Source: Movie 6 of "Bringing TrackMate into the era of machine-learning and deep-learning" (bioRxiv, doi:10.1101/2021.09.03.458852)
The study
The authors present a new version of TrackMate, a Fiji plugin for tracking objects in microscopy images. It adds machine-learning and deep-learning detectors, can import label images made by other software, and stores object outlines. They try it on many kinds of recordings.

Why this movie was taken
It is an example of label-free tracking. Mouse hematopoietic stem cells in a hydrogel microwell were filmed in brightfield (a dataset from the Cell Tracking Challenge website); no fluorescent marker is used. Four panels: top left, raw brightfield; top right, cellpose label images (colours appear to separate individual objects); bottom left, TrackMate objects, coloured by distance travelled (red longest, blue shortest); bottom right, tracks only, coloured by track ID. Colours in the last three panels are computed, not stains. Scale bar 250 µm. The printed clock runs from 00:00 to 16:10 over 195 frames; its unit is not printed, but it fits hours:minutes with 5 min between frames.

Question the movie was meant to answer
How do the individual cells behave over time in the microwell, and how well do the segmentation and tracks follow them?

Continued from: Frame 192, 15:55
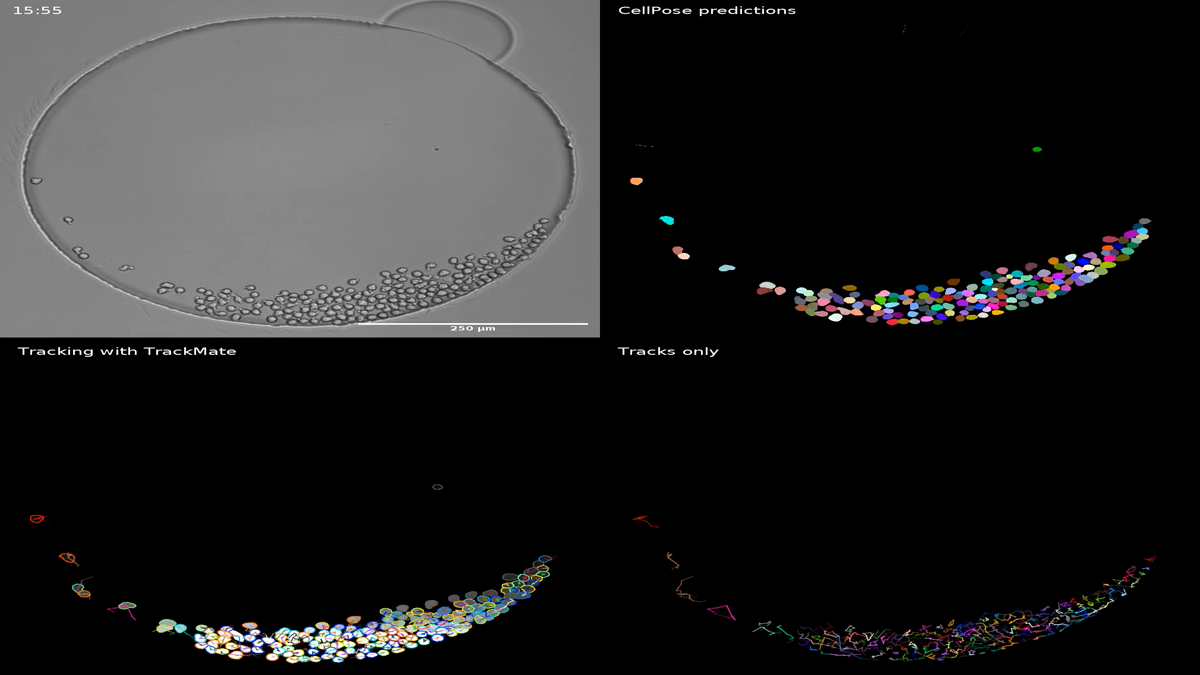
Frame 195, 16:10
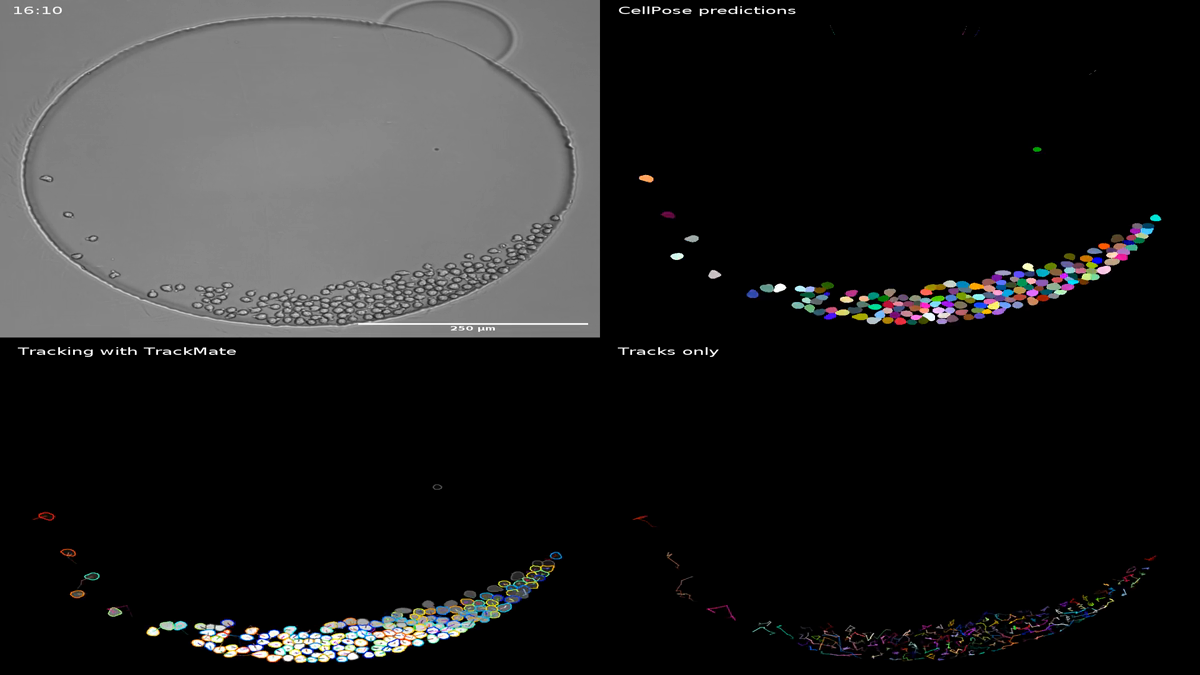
The leaders end the recording by scattering, and the touching pair finally splits. The two cells are stretched and joined by a narrow process at 15:55, only just separated at 16:00 with their tails pointing at each other, and clearly apart by 16:05. The front one then heads onto the open floor while the other stays nearer the wall, leaving them nearly 40 µm apart. After about three hours together, they separate within minutes, so any adhesion was weak and reversible, and probably held through the tail.

The wanderer reverses again, leaving the wall after 16:00 and moving about 13 µm in ten minutes. The cell behind the former pair runs outward about 20 µm by 16:05, then slips back. One cell detaches from the small group at the crescent's edge, while the opposite tip creeps outward about 13 µm, undoing its retreat. These staggered, divergent paths favour self-steering over a continuing disturbance of the medium.

TrackMate keeps distinct travel-distance colours on the parted cells, suggesting their identities held. Most cells still remain in the crescent. About 155 are now present against about 82 at the start, close to a doubling in 16 hours, and the divisions seen throughout account for it.

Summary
These mouse blood stem cells behave as a loosely cohesive, crawling and steadily dividing population. Most stay in a crescent along one stretch of wall, but their number rises from about 82 to about 155, a doubling time near 17 hours. Divisions are visible throughout: a cell swells, loses its tail, stays smoothly round, and is replaced within five minutes by two small cells in contact, sometimes with a furrow (03:10, 11:15, 12:40). From about 02:00 to 06:00 one cell leaves, turns back and rejoins. From about 08:00 a different cell sets out from the same end, while the first explorer follows, rounds up and divides at 09:35. By 13:30 the new wanderer heads a file of six, and at 16:10 several leaders are scattered along the wall. The opposite tip advances more modestly. Leaders alternate pauses with runs of 1–2 µm per minute, briefly above 3, usually with a trailing tail. This fits amoeboid crawling with intermittent polarity, though no cytoskeletal marker shows it. Neighbours moving in different directions argue against flow. Thin strands between cells suggest that weak adhesion helps keep them together; local signals or a sloping floor may add to it.

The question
The movie answers this well for sparse cells and partly for the crowd. The frames at 09:20, 13:30, 14:40 and 16:10 show the wanderer's long, intermittent trip, and its TrackMate line repeatedly matches where it goes. At 09:35 one daughter keeps the mother's track and the other starts a new one, with different travel colours thereafter. Cellpose separates most touching cells. In the crowded crescent, identities and lineages cannot be verified, and no ground truth is shown. Many inner-face objects lack distance coding at 15:55 and 16:10, probably from broken links. Errors persist: the motionless speck is tracked throughout, and a large false object beyond the rim enters TrackMate intermittently, for example at 04:05, 10:35 and 13:30.

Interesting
1. Exploration is uneven: long-range leaders, early and late, come from one end, increasingly after 12:00 as the crescent fills. This could reflect a motile subset, crowding pressure from proliferation or local floor shape. The pattern is clear, but its cause is not, and this is one well. Flat and rotated wells, varied densities and division blockers would separate these.

2. Cells are joined by thin, extensible strands: two inner-face cells at 14:30, and the pair that travels together from about 12:55 and parts near 16:00. In migrating human CD34-positive progenitors, the rear uropod carries adhesion molecules (PMC2794375), so tails may act as weak, reversible tethers. I am confident of the strands, less of their role. Adhesion-blocking antibodies and higher-resolution imaging of membrane and uropod markers would test it.

3. The doubling time near 17 hours is short for stem cells leaving quiescence, which in other microwells took about 45 hours to divide first, with shorter cycles afterwards (PMC5548907). These cells are therefore probably activated and progenitor-like by now. After the 09:35 division one sister stays out and the other returns by 11:30. Whether sisters inherit different motility, or merely meet different surroundings, needs many tracked pairs with a fate reporter.

